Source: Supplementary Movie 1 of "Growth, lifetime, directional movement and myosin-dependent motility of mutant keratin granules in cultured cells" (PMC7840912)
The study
Mutations in keratin 5 or keratin 14 cause the blistering skin disease epidermolysis bullosa simplex, in which keratin collects in cytoplasmic aggregates. The authors film cultured human epithelial cells making a mutant keratin, develop automated image analysis to follow single keratin granules, and test what inhibiting myosin II does to them.

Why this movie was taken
It is the basic recording of an untreated cell and supplies raw data for much of the tracking analysis. One MCF-7 cell (mammary adenocarcinoma line) stably produces EYFP-K14R125C, a disease-mutant human keratin 14 tagged with yellow fluorescent protein. The only signal is this tagged keratin, shown inverted: dark means bright fluorescence, and keratin granules appear as dark spots. Single panel; each frame is a projection of 5 confocal planes covering most of the granule signal, 3 frames per minute (20 s apart), with the printed clock running from 00:00 to 59:40 min. Scale bar 10 µm.

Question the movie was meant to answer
What, if anything, happens to individual mutant keratin granules over time in a living cell, and where in the cell?

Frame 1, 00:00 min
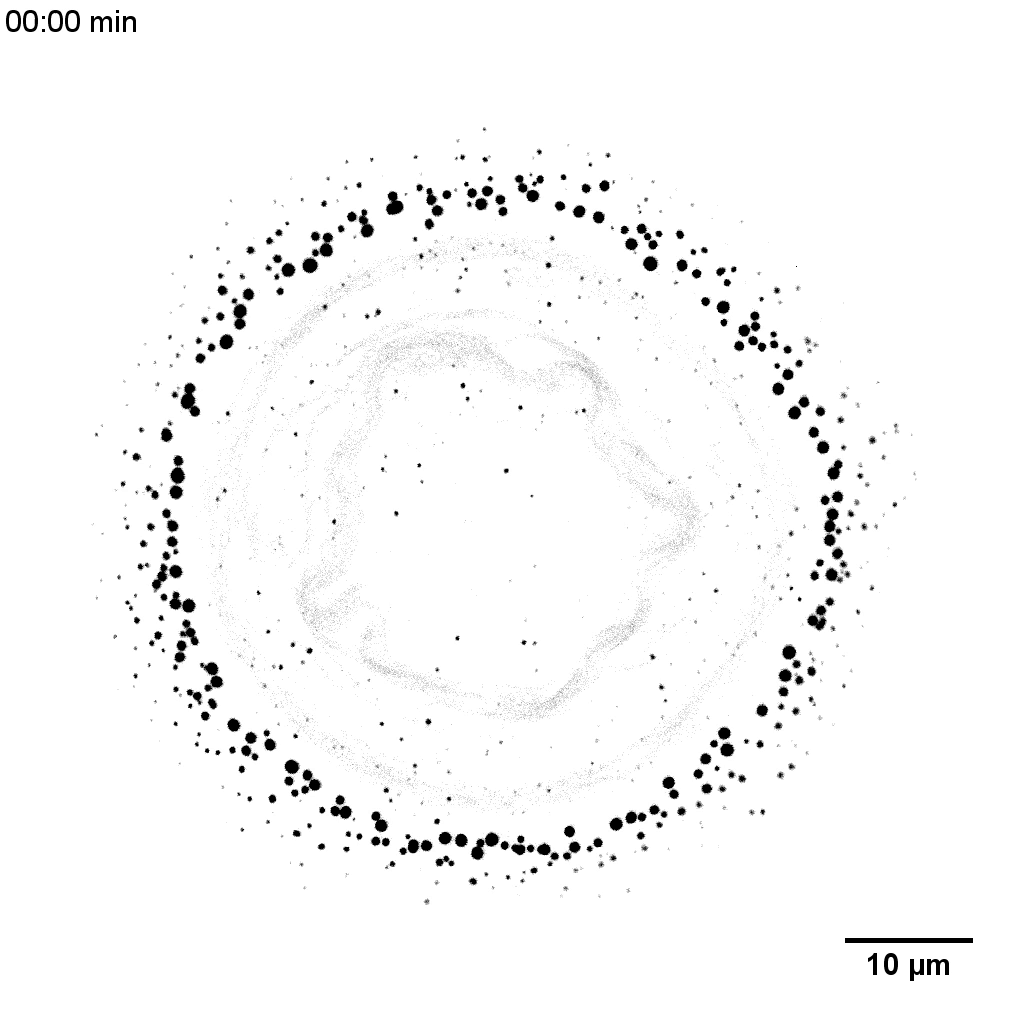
This MCF-7 cell carries a keratin that cannot build a proper network. Keratins normally pair as type I and type II partners, and these heterodimers assemble into filaments that brace an epithelial cell. In other epithelial cells, keratin particles nucleate near the edge, move inward with actin's help and join the network, which partly disassembles into diffusible subunits that are reused (PMC4805305). The R125C change lies at the start of the K14 rod, in one of the conserved end motifs important for filament assembly, so the protein collects in granules, probably together with partner keratins.

The tagged keratin here is nearly all granular, with no clear filament network. Granules are sorted by size along the cell radius: tiny ones populate the outermost few micrometres, the largest, about 1 µm across, form a ring just inside, and the interior holds only scattered small ones. Faint wavy bands circle the inner cell; they may be soluble keratin in thicker cytoplasm or a few sparse bundles that took up the tagged protein. Untagged keratins would be invisible.

This gradient suggests that granules are born at the edge, grow while moving inward, and then disappear, but a still image cannot show direction. Stable aggregates trapped at the periphery could look similar. Following single granules will test whether they form, move, fuse or dissolve.

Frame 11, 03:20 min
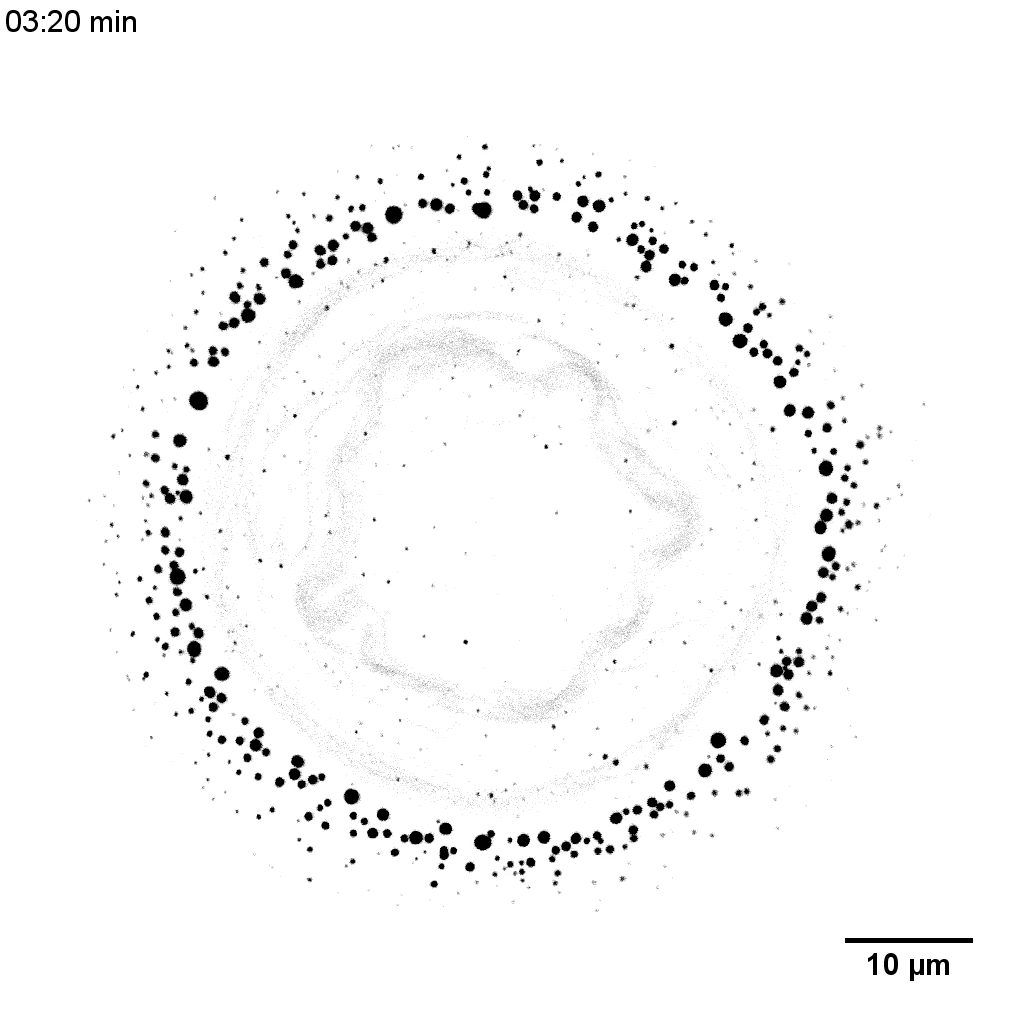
The granules prove to be mobile and short-lived rather than trapped aggregates, which weakens the static explanation. All around the cell they move toward the centre, fastest at the margin (about 0.4 µm per minute), slower in the ring (about 0.25) and slowest just inside it (about 0.15). Keratin in migrating keratinocytes also flows inward fastest at the periphery (PMC7067805), and actin flow is a likely carrier, although actin is not visible here.

Most growth needs no fusion. Margin granules that meet no neighbour enlarge from about 0.25 to 0.40 µm in 3 min 20 s, probably by taking up soluble keratin. Granules also fuse: a cluster of three becomes one elongated body within about a minute, then one large round granule by 01:40, and neighbouring pairs merge similarly. This rounding suggests soft, possibly liquid-like material.

At the inner side of the ring, some large granules shrink over successive frames without visibly joining a neighbour, and at least one, about 1 µm wide at the start, essentially vanishes. Disassembly into soluble keratin is likely, though departure from the imaged planes remains possible. The ring itself barely shifts, so inward supply and loss appear nearly balanced.

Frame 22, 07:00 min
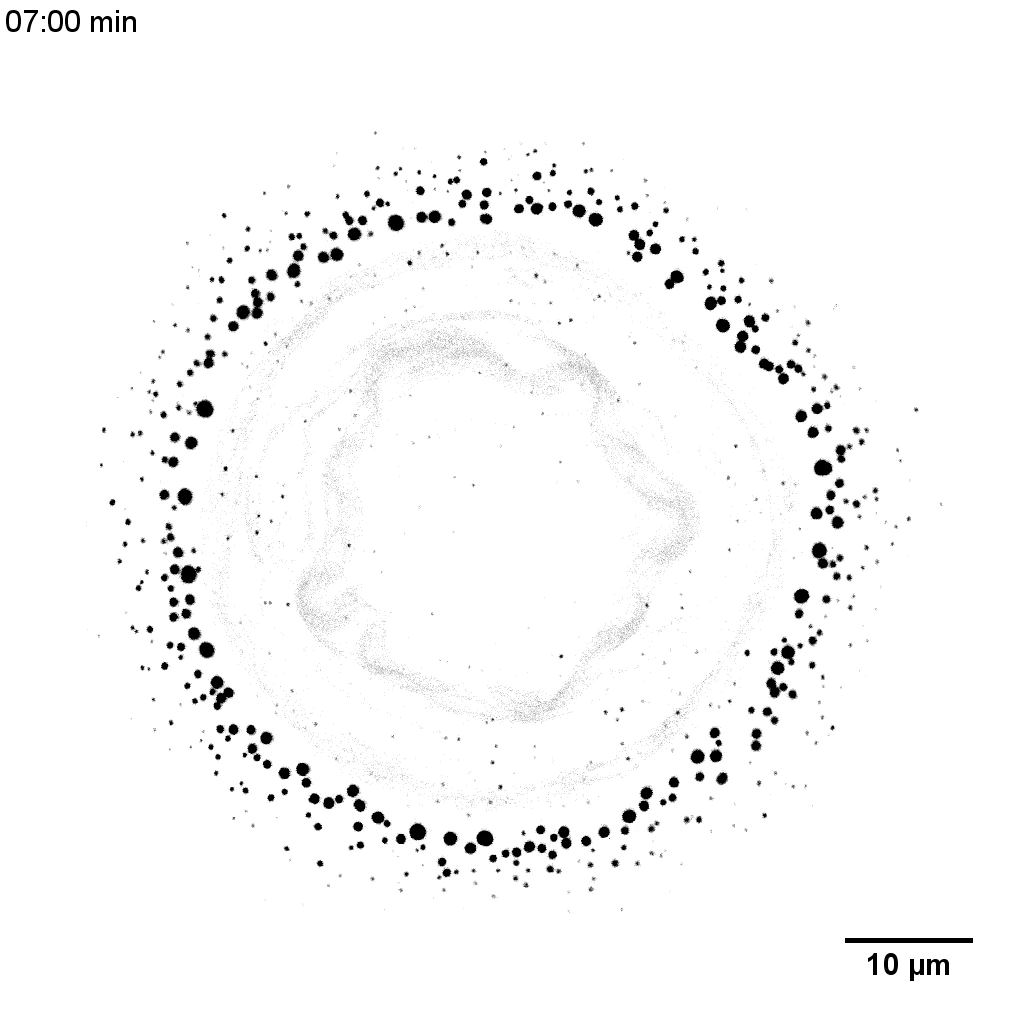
The cell keeps cycling its mutant keratin: granules enlarge steadily and fuse on their way to the ring, then lose material at its inner side. On one flank, two granules of a close trio merge by about 05:20 and round up into one body, while the third stays separate and shrinks. A larger granule further along is fusing with a neighbour at 07:00, so contact does not always lead to fusion.

Loss already runs to completion: on the upper right, a granule more than 1 µm wide at the start of the recording has shrunk almost in place and is gone by about 04:40. Elsewhere, one of the largest granules shrinks steadily, with no visible merger, and moves only about 0.5 µm, while its outer neighbour does not shrink and moves more than 1 µm inward. This local, gradual loss favours disassembly into soluble subunits over focus drift, which would affect neighbours alike. Inward transport is weaker there too: granules inside the ring move about 0.14 µm per minute, against 0.4 at the margin.

Small granules still populate the margin and the ring barely moves, consistent with continued supply from the edge. Why granules dissolve there is unknown; local phosphorylation of keratin is one possibility.

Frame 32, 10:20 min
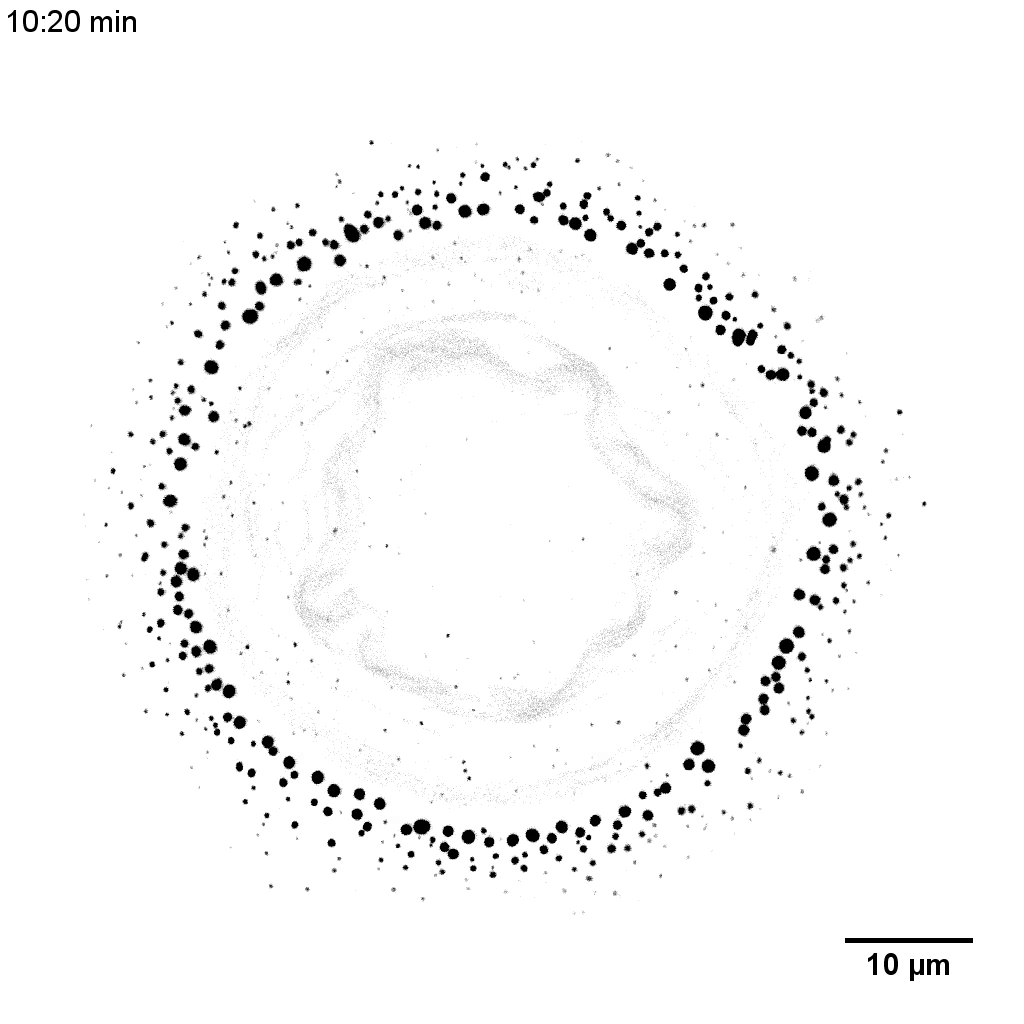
The same granules are now seen going through two stages, fusion and then loss, which ties together events seen earlier in separate granules. On the upper right flank, a touching pair becomes one round body by about 08:00, moves slightly inward, then stays nearly in place and gets smaller by 10:20. In a neighbouring cluster, members merge by about 08:00, and the product is also visibly reduced by 10:20.

On the opposite flank, one of the largest granules moves about 1 µm inward and shrinks steadily without a visible merger. Meanwhile a touching pair close by appears to consolidate into a single larger body, so bleaching or focus drift is a poor explanation for the shrinkage.

Large granules losing material is the reverse of simple ripening, where they would grow at the expense of small ones. Location, or time since reaching the inner side of the ring, probably controls disassembly, perhaps through keratin-modifying enzymes there. Released subunits may supply new granules at the margin, but recycling is not visible here.

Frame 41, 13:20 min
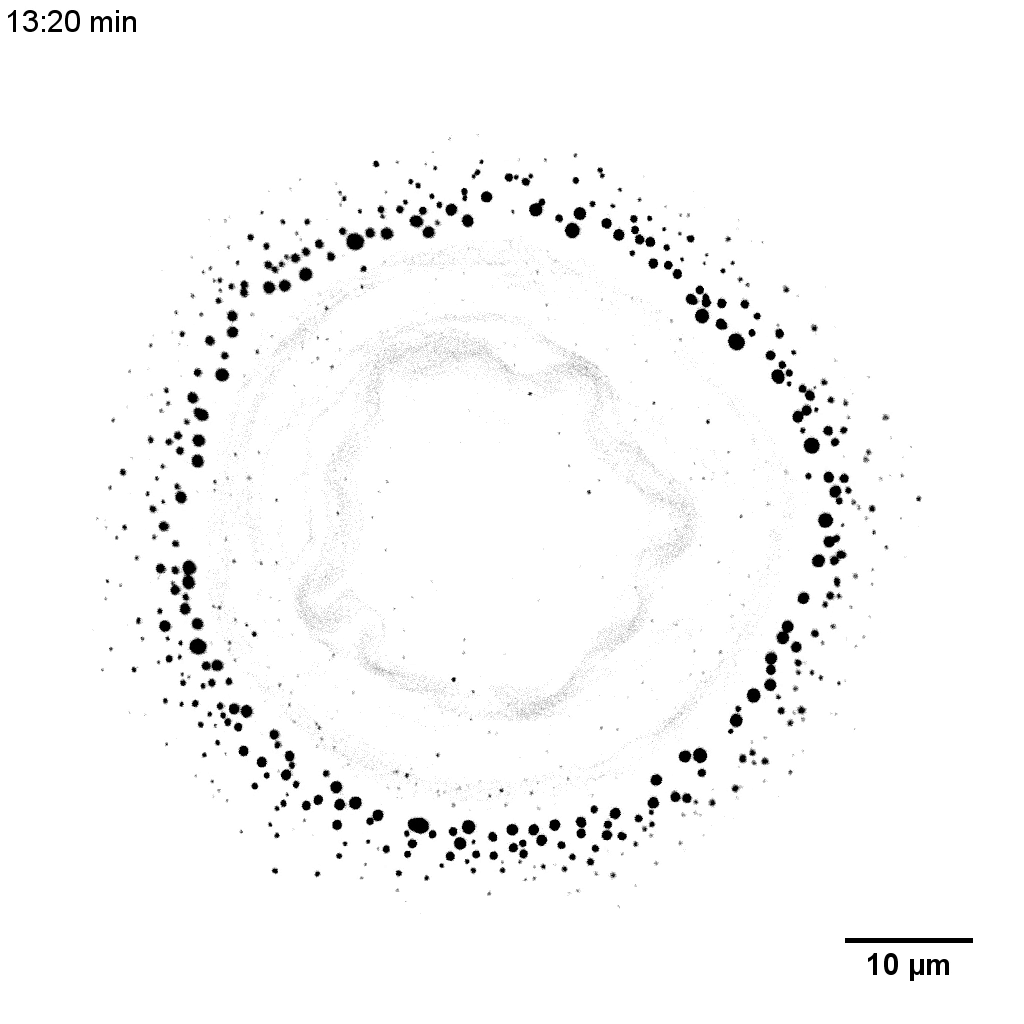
The cell now dissolves completely a granule whose assembly was seen, so fusion is followed by terminal loss. On the left flank, the body built from three granules by 01:40, about 1.5 µm across at 03:20, has crept nearly 2 µm inward, dwindled inside the ring and is gone by about 12:00. On the upper left flank, another granule about 1 µm wide stays almost in place while getting smaller through successive frames, and is gone by 13:20. Neither visibly splits, which favours release of soluble keratin from the whole body over fragmentation.

At the top, a granule on the inner side of the ring shrinks away while the close pair just outside it fuses into one larger body. Such opposite fates within 1–2 µm fit a local switch, perhaps a modifying enzyme, better than bleaching or focus drift.

Behind these losses, outer granules keep arriving: one on the left flank moves about 1 µm inward in 3 min. The ring is therefore probably a turnover zone, persisting while its granules are replaced.

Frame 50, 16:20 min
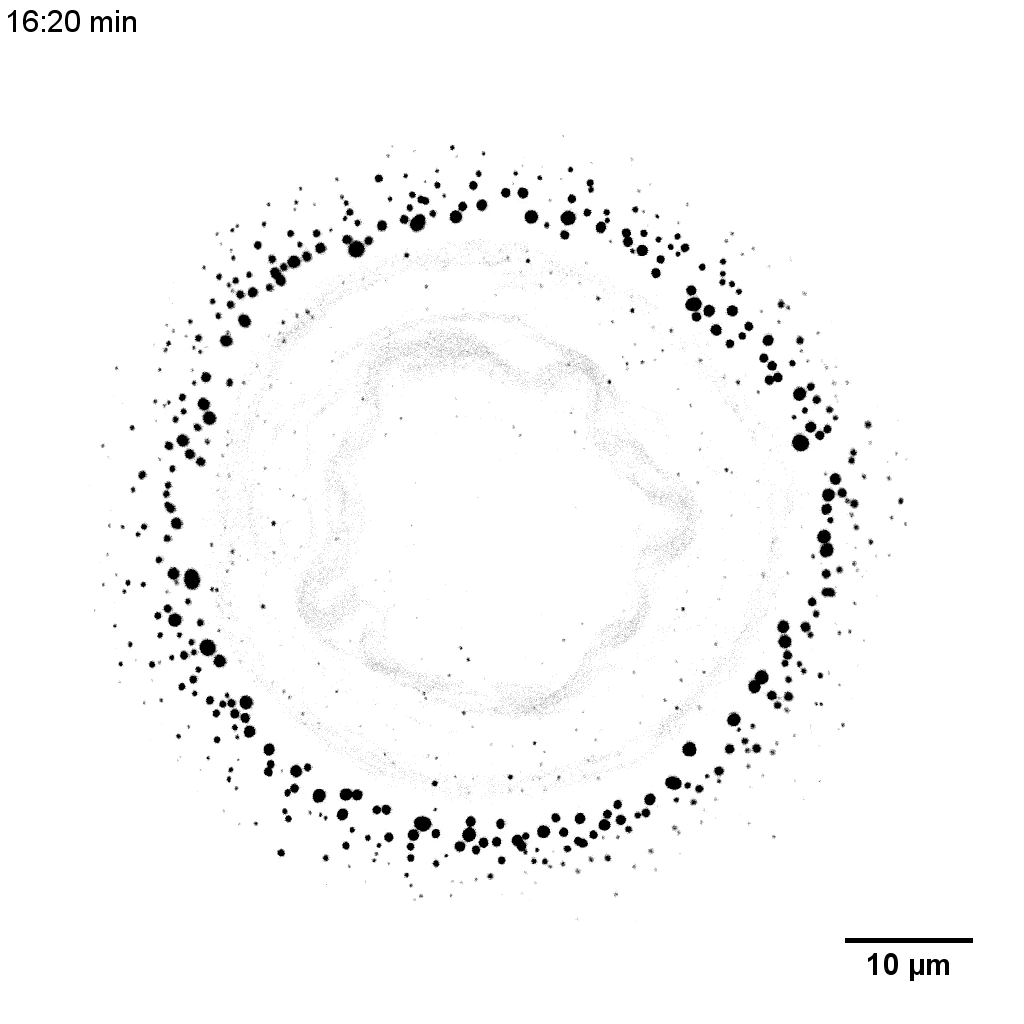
The keratin cycle is running fast enough for one granule to be built and start dissolving within this interval. On the lower right flank, a close pair fuses by about 14:00; the product rounds up and is clearly smaller by 16:20. Another pair merges nearby by 14:40 and also shrinks slightly as it moves inward. Fusion therefore adds size but does not appear to stabilise the keratin.

Further up that flank, a granule about 1 µm across is lost by 16:00, after shrinking without a visible merger. Its outer neighbours move in as a large, touching pair. Higher still, another large granule travels almost 1 µm inward without obvious loss. Having reached a large size is thus not enough to trigger disassembly; position, or an enzyme active there, remains the more likely control. New fusions on the left flank and at the lower edge keep the ring stocked while its members turn over.

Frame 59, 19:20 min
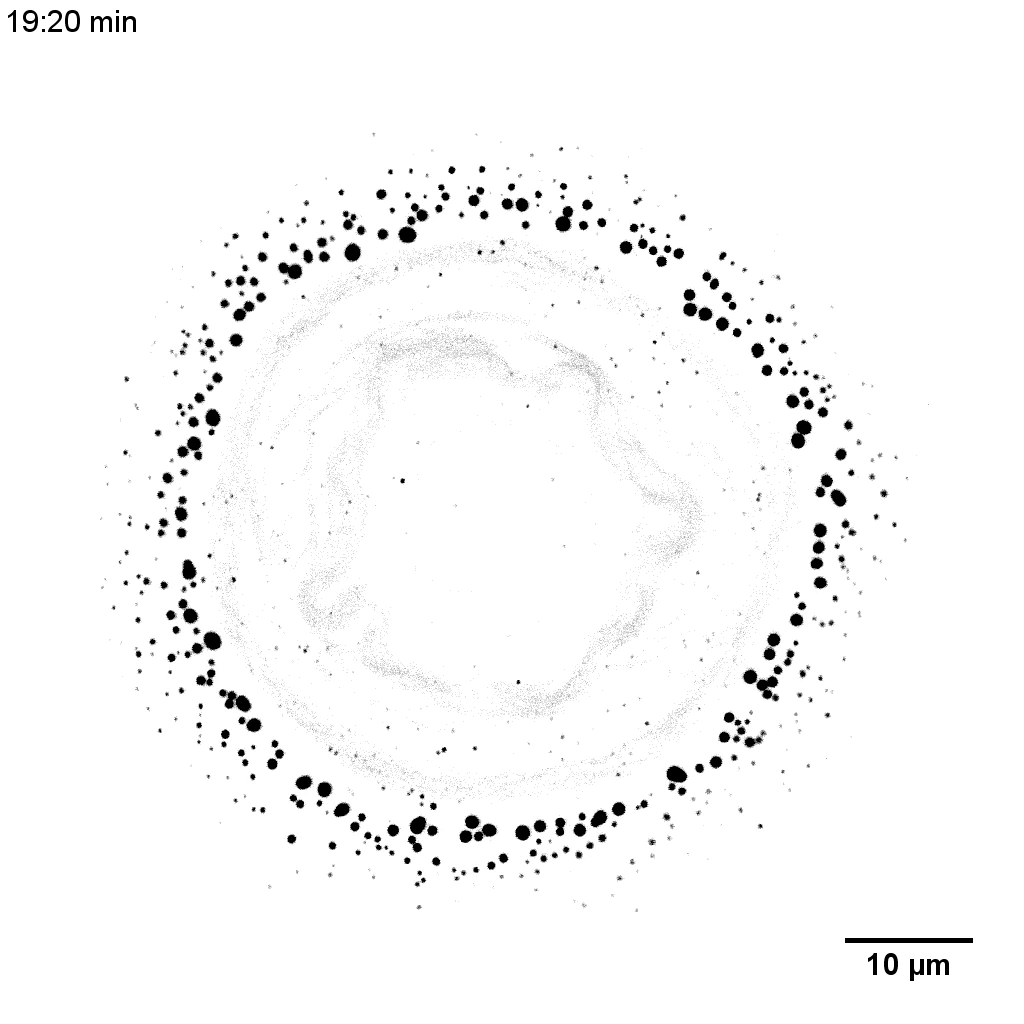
The cell now takes mutant keratin from fusion to complete loss within about 3 min, the shortest lifetime followed so far. At the lower left of the ring, a touching pair merges by 16:40, rounds up by 17:20, then shrinks almost in place and is gone by 19:20, while granules next to it remain.

Large size gives no protection either. On the left flank, one of the biggest granules, over 1 µm across, shrinks through successive frames and is lost by 19:20 as its smaller outer neighbour moves about 1 µm inward to take its place.

Just below, a granule dissolves by about 18:00, yet a larger one only about 1.5 µm away, at much the same depth from the edge, keeps its size. This qualifies the earlier emphasis on position: depth alone does not set the moment of disassembly. Each granule probably also needs a local trigger, perhaps keratin phosphorylation or loss of its actin attachment, neither of which is visible here.

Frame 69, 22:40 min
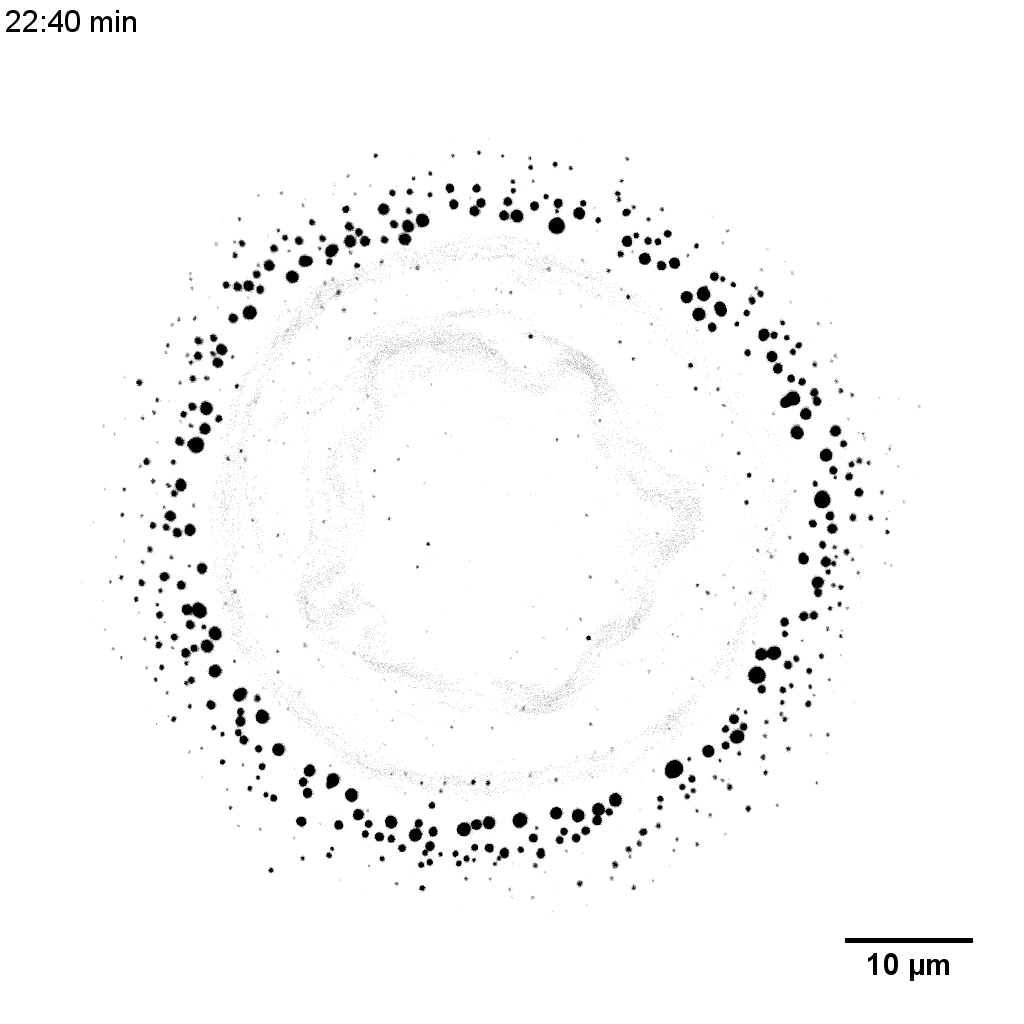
The cell goes on fusing and dissolving granules side by side, and fusion does not fix when a granule starts to dissolve. On the left flank, a touching pair rounds up by about 20:00, moves roughly 1 µm inward and is visibly smaller by 22:40. On the lower right, a pair fuses into one large round body over the same period and has not obviously shrunk. Some local trigger, or time since arrival, probably sets the start of loss.

At the lower left, a granule about 1 µm wide shrinks progressively after 20:20 and is gone by 22:40. Its neighbour, about 1.5 µm away, survives, and an outer granule moves in beside it. Close by, two small granules merge by 21:00 and persist as one.

Despite these losses, the faint inner keratin signal does not visibly rise. Released subunits probably spread through the cytoplasm, where dilution could hide them, or are reused quickly; this display cannot separate the two.

